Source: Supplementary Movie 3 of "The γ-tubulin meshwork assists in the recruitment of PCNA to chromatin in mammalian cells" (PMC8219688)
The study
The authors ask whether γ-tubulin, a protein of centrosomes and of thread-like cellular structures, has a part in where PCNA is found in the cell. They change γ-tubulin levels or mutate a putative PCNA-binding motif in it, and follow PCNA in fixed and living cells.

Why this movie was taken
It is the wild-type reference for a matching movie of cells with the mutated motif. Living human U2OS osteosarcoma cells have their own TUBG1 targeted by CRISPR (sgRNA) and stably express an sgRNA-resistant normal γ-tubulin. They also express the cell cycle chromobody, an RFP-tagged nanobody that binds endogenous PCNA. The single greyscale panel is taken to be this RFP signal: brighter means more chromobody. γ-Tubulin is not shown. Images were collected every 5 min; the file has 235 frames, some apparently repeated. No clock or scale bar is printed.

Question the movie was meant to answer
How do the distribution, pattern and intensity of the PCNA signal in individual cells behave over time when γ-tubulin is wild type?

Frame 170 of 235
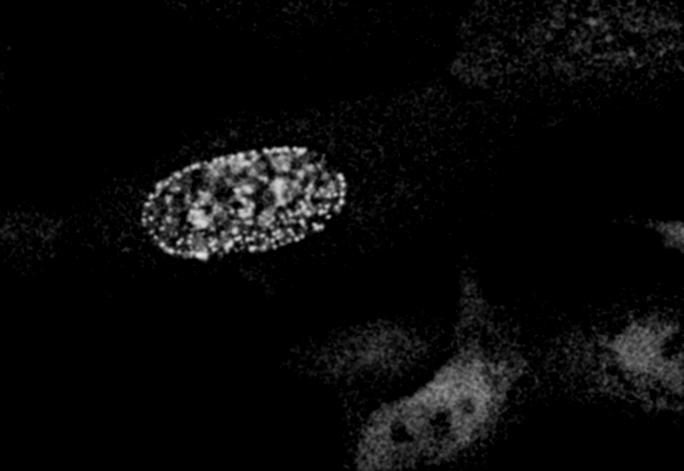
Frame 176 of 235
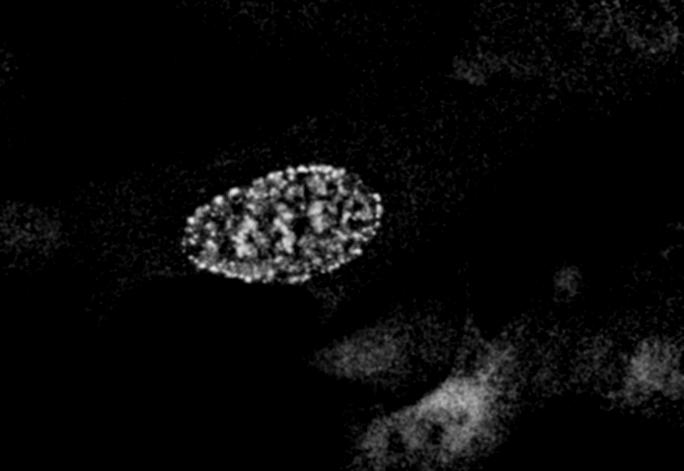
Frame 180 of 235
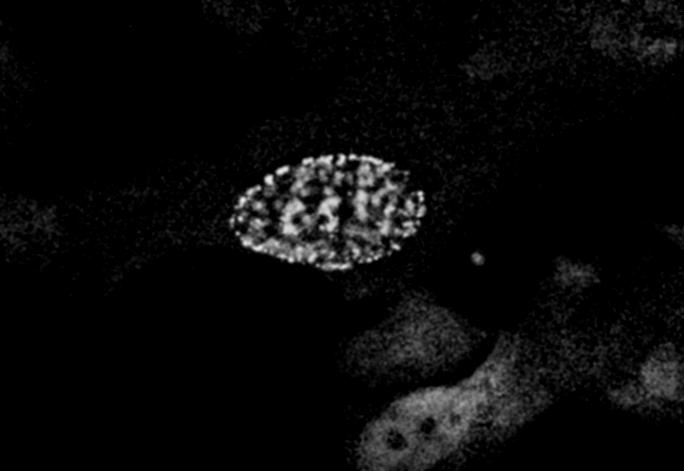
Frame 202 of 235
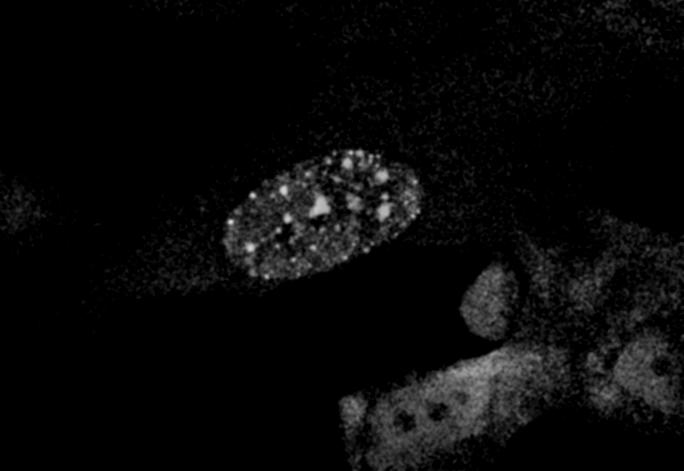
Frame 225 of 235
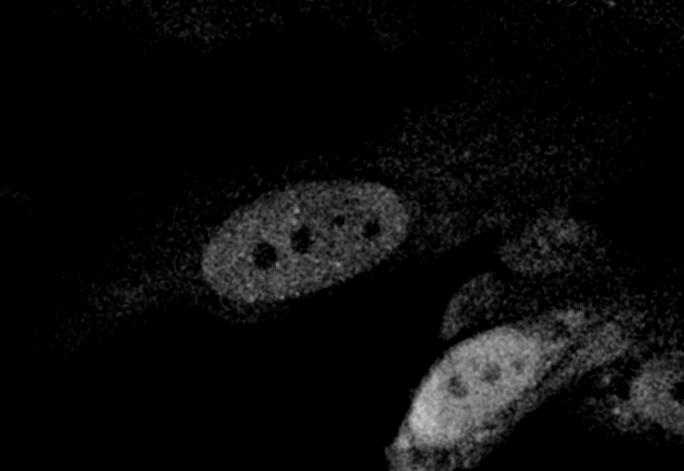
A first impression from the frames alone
Diffuse nuclear pool seems almost absent in late S, then reappears quickly. Seen: at 184-197 gaps between clusters are nearly as dark as nucleoli or background, so the nucleoli no longer stand out; by 202-209 the same nucleoplasm is evenly lit. Neighbouring cells show no matching change in display. Known: fewer forks are expected to be active late in S, and much PCNA is normally unbound. Inference: a minimum in the visible free pool just when sites are few suggests unusually strong retention in clusters, limiting PCNA or chromobody, or clipping and deconvolution-like suppression around bright objects.

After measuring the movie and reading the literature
Dark nucleoplasm between late-replication PCNA clusters refills
In 1 of 3 cells measured, the space between large late-replication clusters of the PCNA probe falls to about a fifth of its later brightness and refills within about an hour as the clusters dissolve; two cells in a less processed movie show no such drop below their later level.

The limits come first. The dark gaps were found in 1 of 3 cells measured, the two cells without them are in another movie, and no bound-fraction test or unprocessed data exist here.

PCNA is loaded on DNA at replication sites and is otherwise diffuse in the nucleus. The first reader noticed that, late in S phase, the nucleoplasm between large PCNA clusters looked almost black and soon filled in.

In this one nucleus the pixels largely bear this out. After alignment, the same gap places read about 49 at frame 176, 14-15 at 193-196, and 61-66 by 207-212. Gaps chosen on neighbouring frames give the same minimum. Two details need correcting. The gaps stay three to four times above cytoplasm. And nucleoli vanish from view mainly because clusters sit over their positions. The fall is gradual; the refill takes about 50 minutes.

Clusters and gaps move in opposite directions, which suggests redistribution, although mean nuclear signal also drops by 22% between 176 and 196. At the lowest point the gaps are about a fifth of the nuclear mean. Published tracking found 31% mobile PCNA in replicating and 82% in non-replicating cells, so ordinary loading and unloading would give a pattern of this kind. That study also found a constant ratio through S, which a progressive fall here would not match unless early foci hide the gaps. Maximal intensity spread at the end of S is also in print.

The depth is doubtful. The image is clipped to zero outside cells and the Methods state rolling-ball subtraction. A noise-free simulation shows that subtraction alone is unlikely to make the gaps, and there is no dark halo beside clusters, but other filters are unknown. In Movie 2, with unclipped background, 0 of 2 cells dip below G2; a harsher measure in one of them dips briefly. Those cells differ in construct and signal. Movie 4 shows no matching stage on the frames viewed.

The refill appeared on the left before the right at frames 199-203. Milder patches occur in G2, so I draw nothing from it, but it is not fully explained.

Fig. 7a pictures the event, possibly in this very cell; Fig. 7c does not plot gaps. The images of Supplementary Figs. 6, 7 and 9 were not opened.

My reading: probably an ordinary change of PCNA from bound to free in this cell, perhaps exaggerated by processing. Unprocessed images of many cells, with FRAP at matched stages, would settle it.

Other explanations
1. PROCESSING DEEPENS A SMALLER REAL FALL (about 30%, may act together with the best explanation). For: outside cells the image is clipped to zero (50-82% of pixels at 0); Methods state rolling-ball subtraction; Movie 2, not clipped, shows no dip. Against: simulated rolling-ball subtraction of a true pool of 60 leaves 44-58 in late-S gaps for radius 25-100. Radius 15 leaves 22, but would cut G2 to about 31, and reapplying it to a real G2 frame still removes 22, so that radius was probably not used. The simulation had no noise and an assumed offset. Gaps are brightest beside clusters, not darkest. No deeper dark band outside the nucleus in late S (3.0 against 2.3-2.9). Other filters cannot be excluded.
2. CHROMOBODY OR PCNA LIMITING (about 6%). For: nuclear mean does not rise while clusters brighten. Against: gaps stay 3-4 times above cytoplasm. Untested otherwise.
3. FOCUS CHANGE (about 4%). For: falling mean signal and patchiness in G2. Against: gradual fall, registration above 0.93, opposite cluster trend in the same plane.
4. γ-TUBULIN EFFECT: untestable; γ-tubulin is not shown and Movie 4 has no matching stage.
5. BLEACHING OR SATURATION: unlikely main cause given recovery and no pixel at 250 in sampled frames.

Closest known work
NEAREST: PMC4725372 (Zessin 2016, passages opened). Same: PCNA split between foci and a mobile pool, 31% fast in replicating and 82% in non-replicating cells. Differs: single-molecule tracking, constant ratio through S (3 late-S cells), no within-cell time course. What is left as new is only a gap time course in one nucleus.
PMC5464964 (Zerjatke 2017, passages opened): intensity spread of endogenous mRuby-PCNA peaks at the end of S and is uniform in G2; explained by larger, brighter foci, gap level not separated.
PMC3447815 (PCNA chromobody line, passages opened): same kind of probe; PCNA moves through the nucleoplasmic pool between sites; foci measured, not gaps.
PMC4448323 (passages opened): late-S large foci against even G1/G2 PCNA, fixed cells.
PMC7619400 (NOT opened, abstract only): excess DNA synthesis without a checkpoint sequesters PCNA and RFC; stressed cells.

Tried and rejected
- First tracking of the nucleus lost frames 181-195; replaced by an aligned stack.
- First Movie 2 tracking kept 49 frames and mis-segmented some; replaced by an 86-frame track. The lower-left Movie 2 cell is cropped and window-measured, so weak.
- Rolling-ball subtraction as sole cause: not supported by a noise-free simulation. Undershoot beside bright objects: not seen.
- Left-then-right refill as evidence for a non-mixing pool: not used, because G2 is patchy too; but the late-S unevenness (2.7-fold at 203) exceeds the G2 example (1.6-fold at 217), so it stays unexplained.
- Blurring the main movie by 2-3 px raises the darkest-30% fraction at 193-197 from 0.19 to 0.27-0.34 but keeps a minimum, so blur alone does not explain Movie 2. Added noise was not tested.
- Top nucleus leaves the field, so no second case here.

